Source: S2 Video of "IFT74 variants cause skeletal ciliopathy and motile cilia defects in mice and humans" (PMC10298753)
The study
The authors examine people with inherited variants in IFT74, and mice with altered Ift74, to learn what the protein does in cilia. IFT74 is a subunit of the intraflagellar transport machinery, which carries building material such as tubulin into cilia.

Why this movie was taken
Nasal brush biopsies were taken from Family 1 because of their airway symptoms. This one is from individual 1.II.2, a boy homozygous for a deletion of IFT74 exon 2, the first coding exon. It shows living respiratory epithelium immediately after collection, before any culture. Other videos show his sibling, his cells after 6 weeks of culture, and a control person. It is a single transmitted-light view with no fluorescent marker. The frame interval is not stated and no clock is printed. The printed scale bar reads 200 µm, which looks too large for cells of this kind, so the calibration is uncertain. A printed 'Length : 7.86 um' is not explained. Many frames are duplicates.

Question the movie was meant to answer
Are cilia visible on this freshly collected airway epithelium, and if so, how are they distributed and how do they move?

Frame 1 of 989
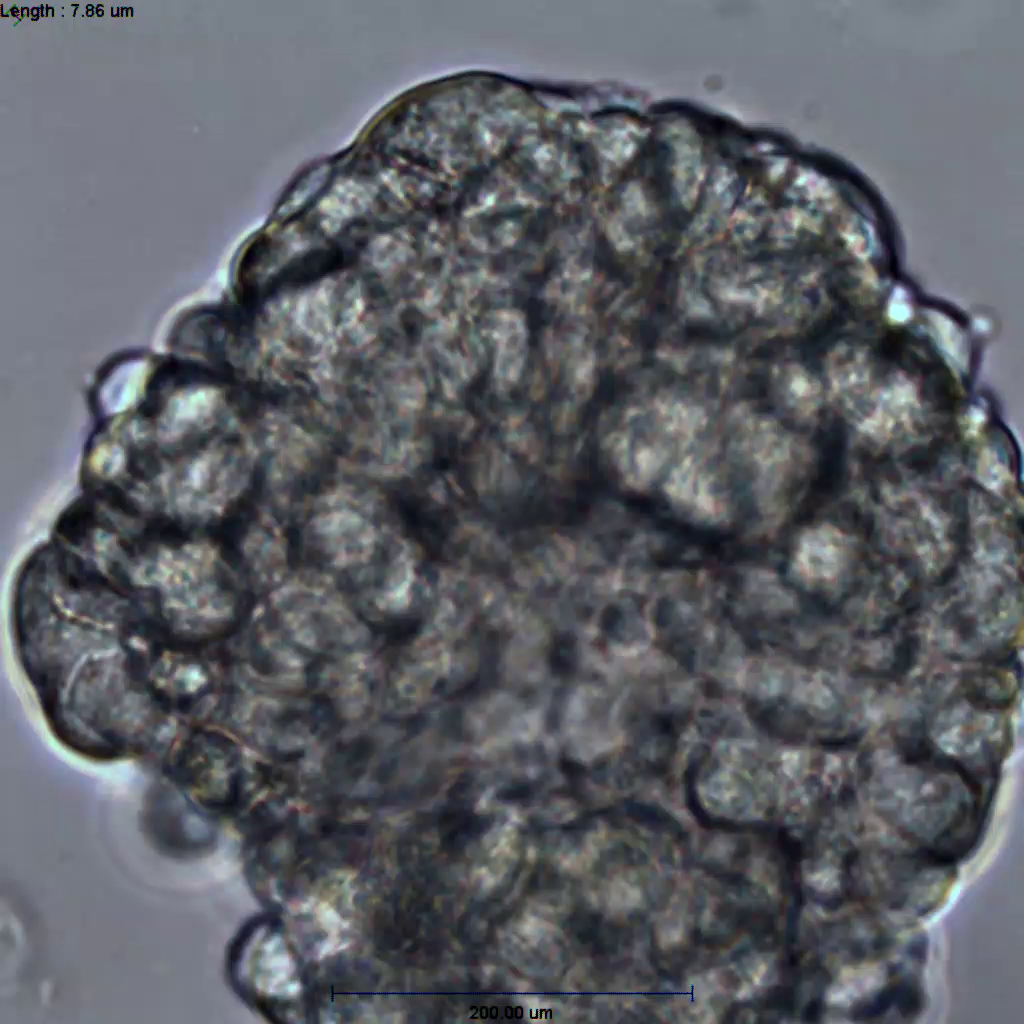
The nasal brush has lifted a clump of respiratory epithelium, a mix that normally includes multiciliated, mucus-secreting and basal cells. In healthy airways, each multiciliated cell carries a couple of hundred cilia on its apical face, and dynein motors bend them many times a second to sweep mucus along. Each cilium is built by intraflagellar transport, in which IFT74 pairs with IFT81 to bring tubulin to the growing tip. Losing the first coding exon should remove IFT74's usual start and N-terminus, a region that helps bind tubulin, so this boy's cells test whether airway cilia can still be built and beat.

The cells are still packed together, with rounded outer cells bulging from the clump and a few blebs or loosely attached cells at its edge, probably from brushing and loss of their normal tissue support. Where the edge is sharp, the cells meet the medium as smooth, bare contours, with no continuous fringe of cilia. That fits missing, sparse or very short cilia, but basal or lateral faces turned outward would look equally bare, and fast-beating cilia can blur in a still. The thin curved lines on one bulging lobe could be membrane folds, cell borders or isolated cilia; only movement can help separate these.

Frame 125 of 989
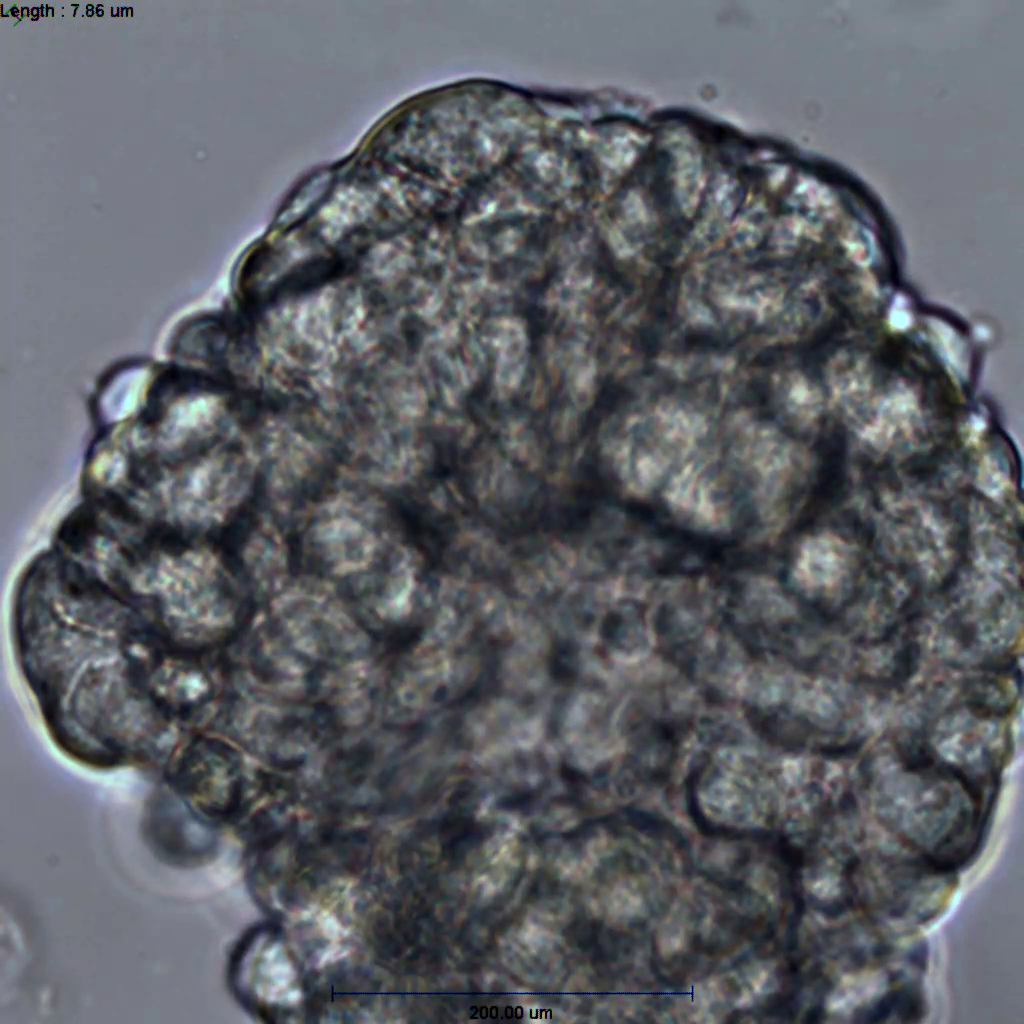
The epithelium shows no ciliary activity over this interval. The packed cells keep their shapes and contacts, and the clump moves smoothly as one rigid unit, without turning, which fits passive drift better than cells crawling or contracting. The outer cells keep the same smooth, bare contours, and no tufts appear along them.

The curved lines on the bulging lobe hold their shape and move with the cell surface. This favours membrane folds or cell borders over beating cilia, although immotile cilia remain possible. A small particle near the top of the clump drifts along with it and jitters a little sideways, with no steady transport along the cells; vigorously beating cilia would normally drive a current that carries such debris away. The medium just outside the cells is also about as quiet as medium far from them, frame after frame through the interval, so a fringe moving too fast to see clearly is unlikely: it would still flicker there. Together this fits cells with few or no working cilia on the exposed faces. It cannot show that cilia are absent: ciliated apical faces could lie inside the clump, and very short or immotile cilia would make no flicker.

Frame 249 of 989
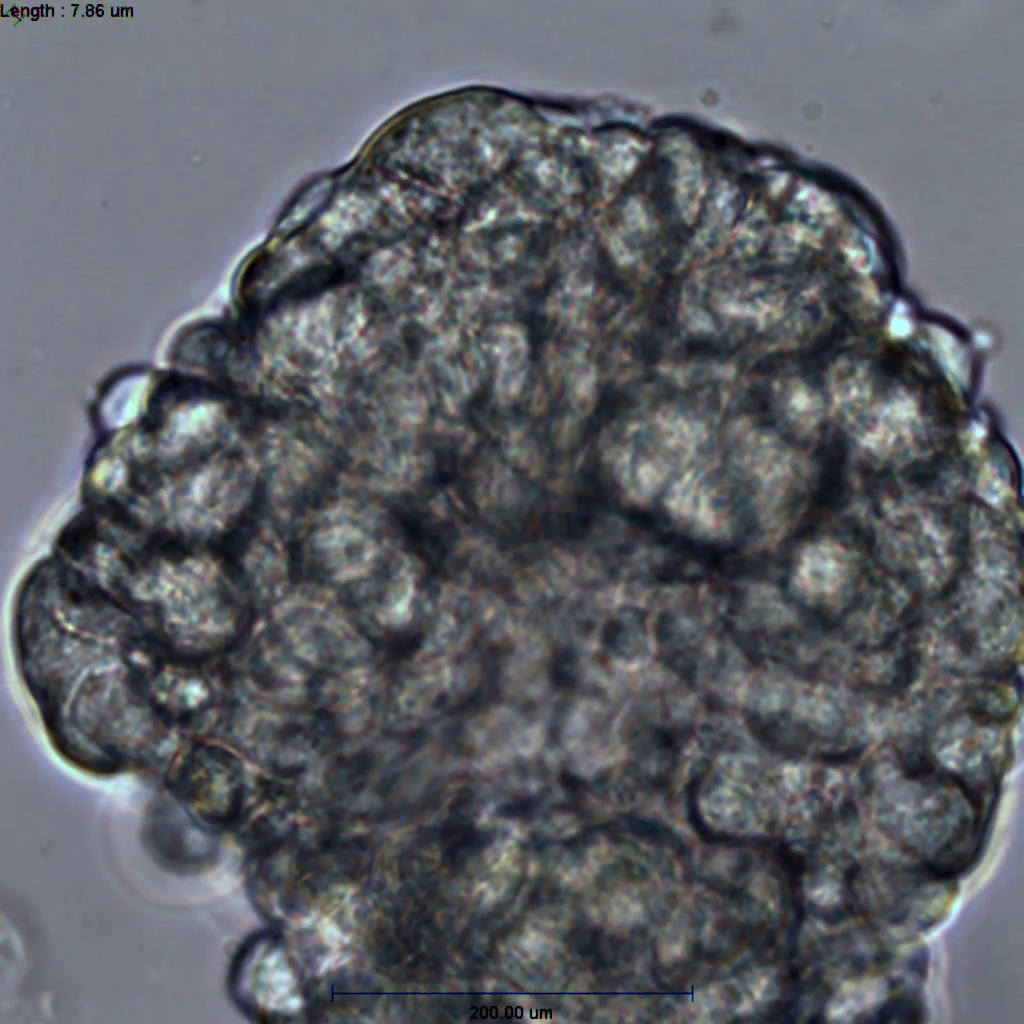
The epithelium again shows no detectable ciliary work. The outer cells keep their bare, rounded contours and the blebs along the edge neither grow nor detach, so there is no sign over this interval that the cells are deteriorating further.

What this stretch adds is the lack of propulsion. In healthy nasal epithelium cultured as floating spheroids, beating cilia often, though not always, spin the whole cluster (PMC5364668). Here the clump drifts at the same slow, steady rate as before and does not turn. The out-of-focus cell beside it moves exactly with it, so that cell is probably attached and says little about flow. A separate cell lying away from the clump shifts by almost the same amount, which points to drift of the whole sample rather than thrust. The nearest free particle stays beside the edge instead of streaming along it. Few, short or immotile cilia would all fit, as would a clump held in place with its ciliated faces turned inward. The stillness therefore strengthens the case against vigorous, coordinated beating on exposed faces, but does not tell failed cilium assembly from failed motility.

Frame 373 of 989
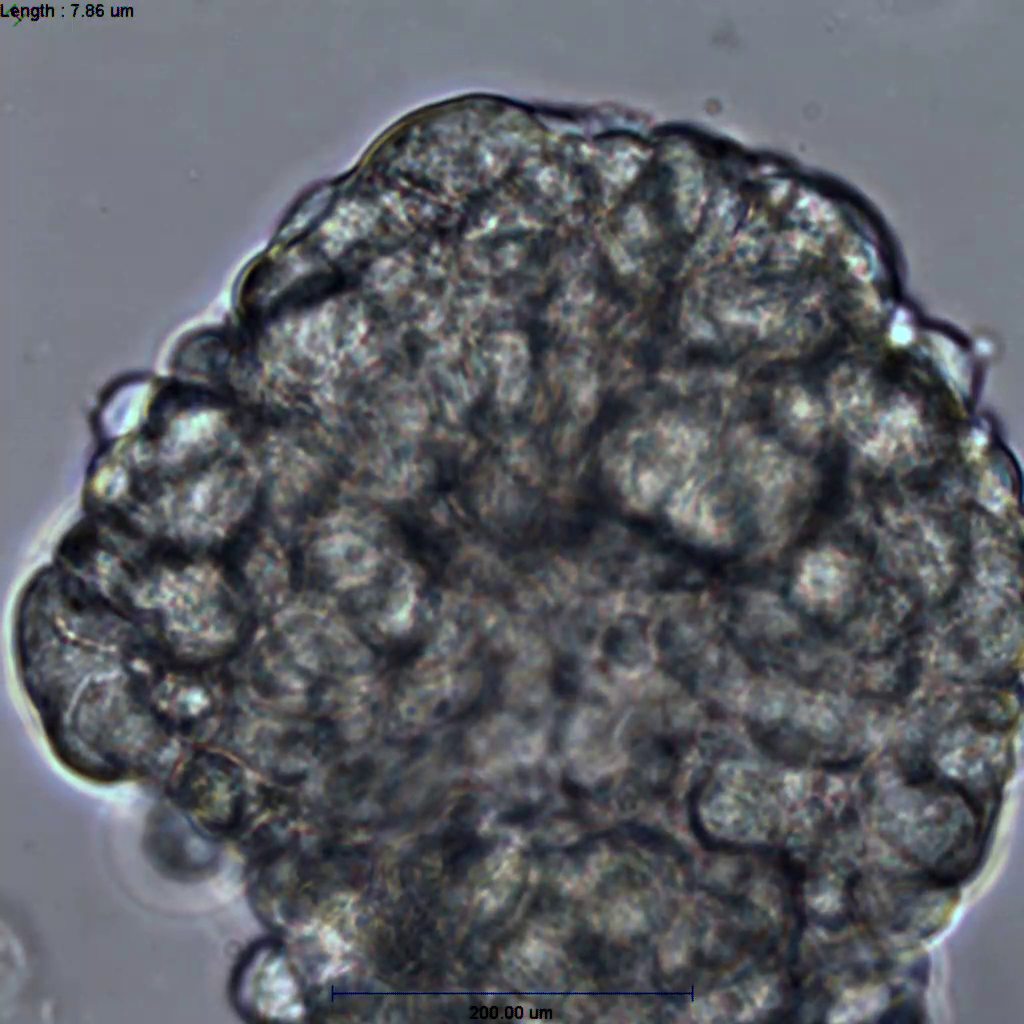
The epithelium still shows no ciliary beating or transport. The rounded outer cells keep their bare contours, their neighbours and their blebs, and the curved lines on the bulging lobe neither bend nor change position relative to the cell surface.

The clump's slight displacement again carries no sign of ciliary thrust. The clump does not turn, and a separate cell well away from it shifts by about the same amount in the same direction. That points to drift of the whole sample rather than cells swimming through the medium, and no local current is evident along the exposed faces.

Such faces would probably clear mucus poorly, which would fit the family's airway symptoms. Impaired tubulin delivery, leaving few or short cilia, remains a plausible cause, but the movie does not show that step. Immotile cilia and hidden apical faces remain possible. Fast beating of normal-length cilia is less likely, because the medium beside the cells does not flicker more than medium elsewhere.

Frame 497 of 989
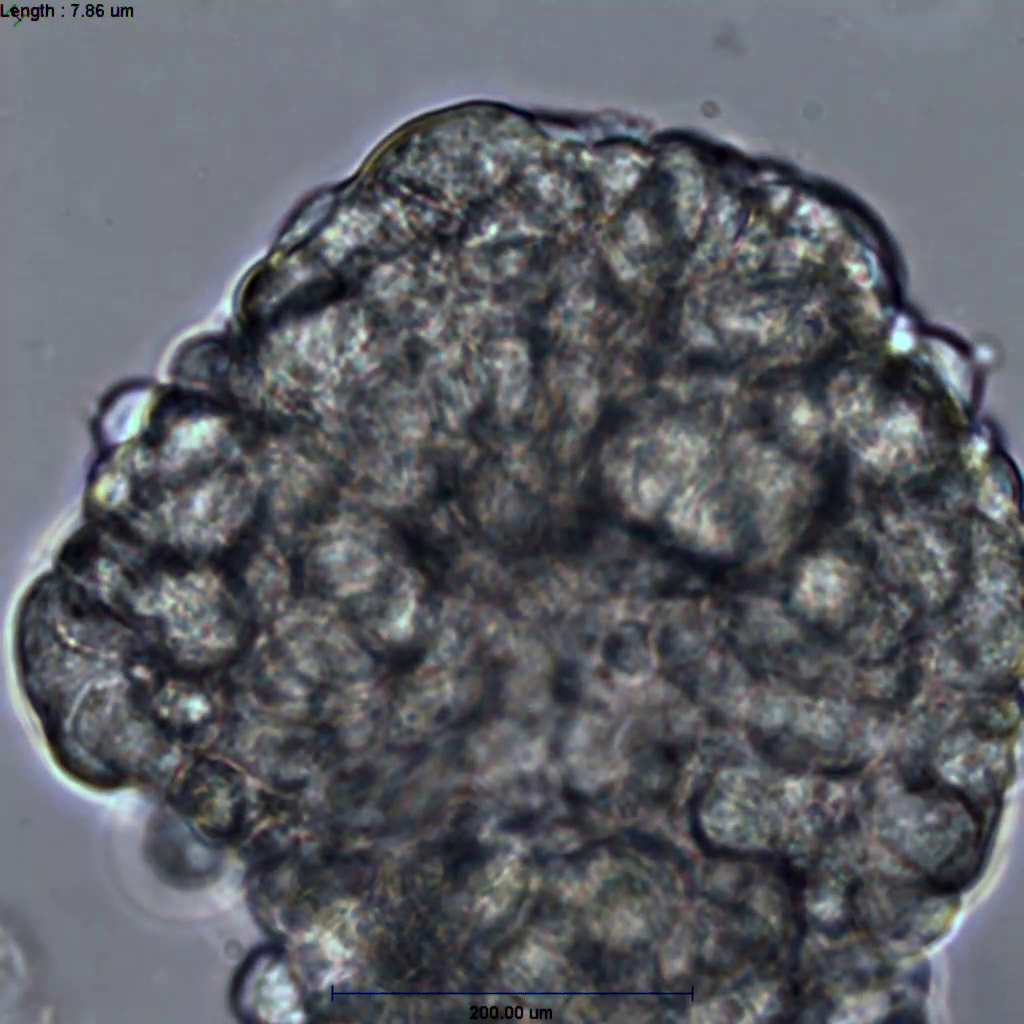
The epithelium still shows no ciliary beating, and its cells neither rearrange nor visibly deteriorate. Along the bulging flank, the outer cells keep the same bare contours, contacts and blebs. The curved lines on the large lobe hold their shape, which again fits folds or cell borders better than bending cilia.

The clump shifts slightly without turning, at the same steady rate as before, and the separate cell away from it shifts by a similar amount, so drift of the whole sample still explains its motion. The nearest free particle does not follow exactly: it lags and steps a little sideways. Its path so far is irregular, with reversals, as expected for Brownian movement of a small particle, perhaps with weak medium flow. It is not swept along the cell edge, as it would be beside a strongly beating ciliated face.

The continued stillness makes occasional pauses in vigorous beating a less likely explanation, although the elapsed time is unknown. Few, short or immotile cilia all remain possible, and hidden apical faces have still not been seen.

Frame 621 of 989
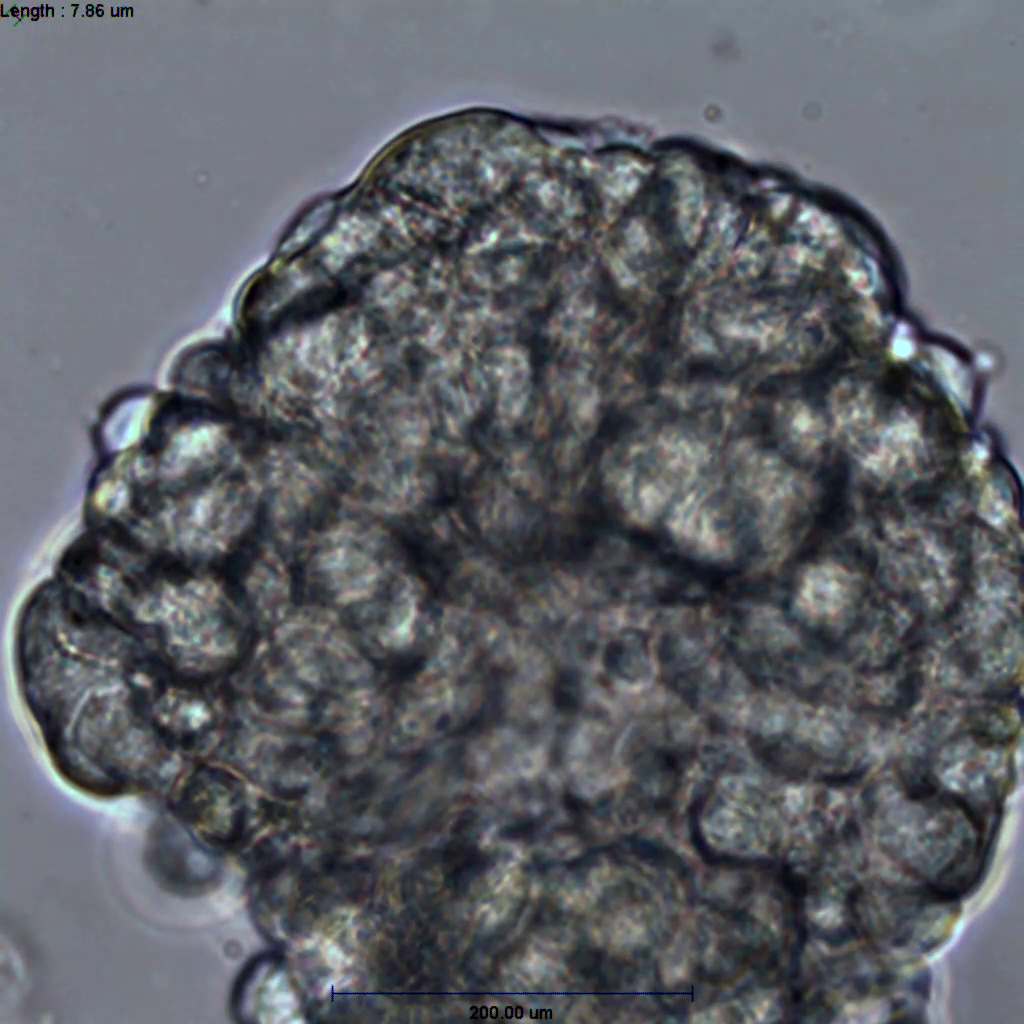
The epithelium still shows no ciliary beating or directed flow, and its cells hold the same arrangement. The outer cells remain bare, their blebs persist, and the curved lines on the large lobe keep their form. The clump's slight displacement is probably passive: it makes no sustained turn, and nearby particles stay close to their original positions instead of streaming along the exposed cells.

Intact outlines and stable blebs argue against rapid breakdown of the clump during filming, but they do not prove that the cells have enough ATP for dynein to work. Injury from brushing, or earlier airway inflammation, could also strip or stop cilia, so this sample alone cannot assign the bare surfaces to the IFT74 deletion. The cultured cells offer a useful test: if they differentiate normally but still lack normal cilia, an inherited assembly defect becomes more likely than local damage. Here, few, short, immotile or hidden cilia all remain possible.

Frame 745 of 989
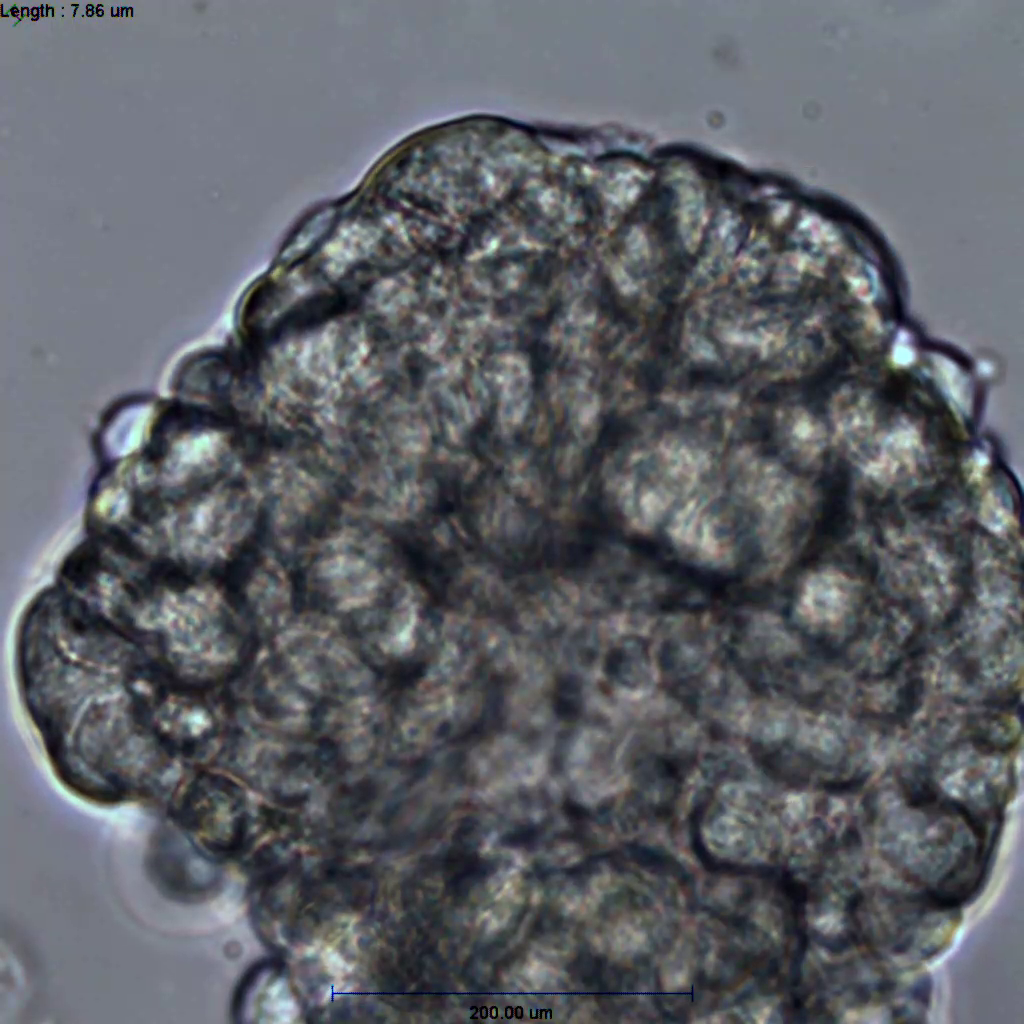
The epithelium still shows no ciliary beating, and its cells do not rearrange. The outer cells on the flank keep their bare contours and contacts, and the blebs beside them neither grow nor detach.

The clump moves a short distance without turning or deforming: its top, bulging lobe and opposite flank shift together. The closest particle above it and the separate cell away from it shift by nearly the same amount, so drift of the whole sample explains this movement better than ciliary thrust. A neighbouring spot stays fixed in the image and is probably dirt in the optics, so it cannot report flow. A slender stalk with a bright bead at its tip, projecting from a bleb on the opposite flank, also keeps its place and shape against the cells. It could be a membrane tether or a mucus strand; a current strong enough to clear mucus would probably make so thin a projection sway, unless it is stiff. With the quiet cell edges, this argues against vigorous beating nearby. The edges still fit few, short or immotile cilia, or apical faces hidden inside the clump.

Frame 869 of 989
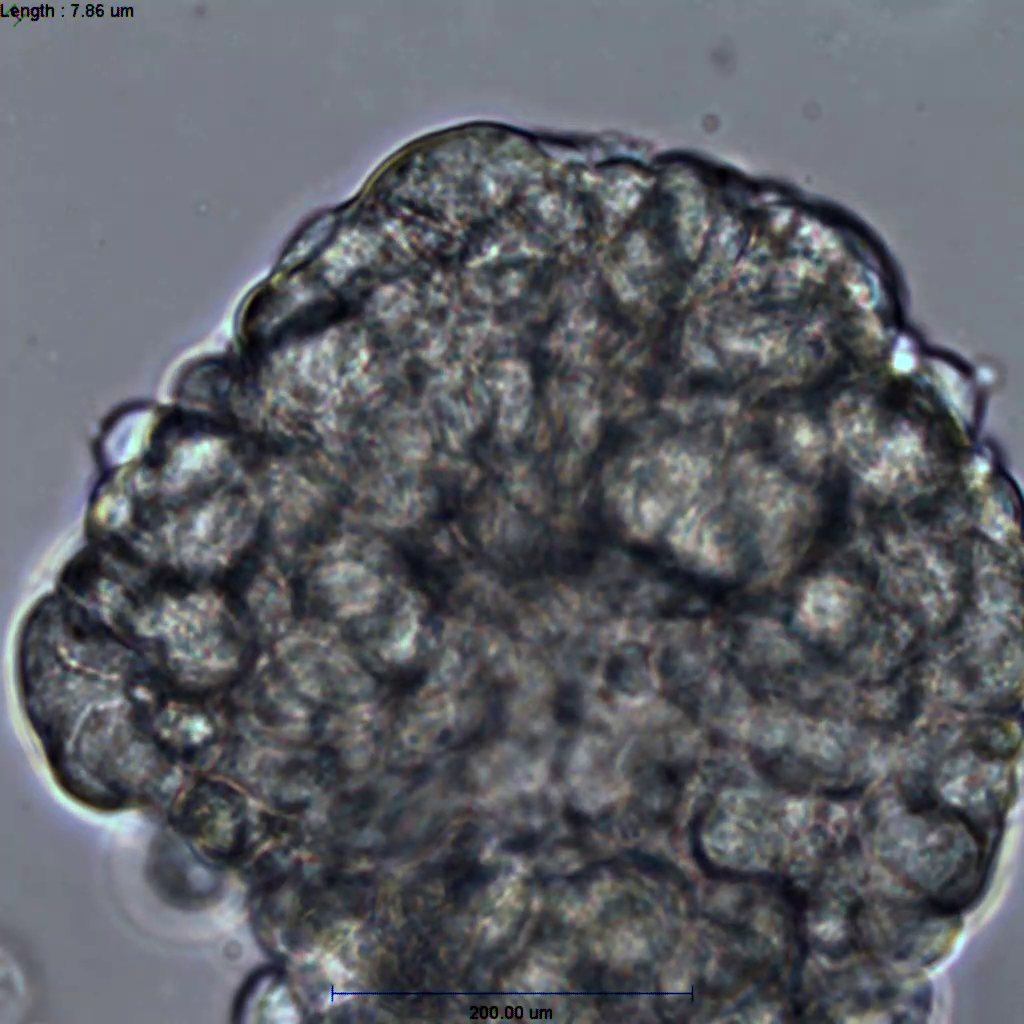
The epithelium still shows no ciliary beating, and its outer cells keep their bare contours, contacts and blebs. The curved lines on the large lobe also hold their shape against the cell surface, so nothing suggests bending axonemes there.

The clump shifts slightly as a unit without turning, at the same steady rate as in every earlier interval, and the separate cell away from it moves by the same amount, so shared drift accounts for the clump's motion. This time the nearest particle does not follow it closely: it lags and slips sideways a little along the clump's top. Because its path wanders rather than running steadily one way, Brownian motion, perhaps with weak medium flow, explains so small a displacement. A strongly beating ciliated face would be expected to carry the particle steadily away, but it remains nearby.

The quiet edges continue to argue against vigorous beating on exposed faces. They do not distinguish failed assembly from short, immotile or hidden cilia.

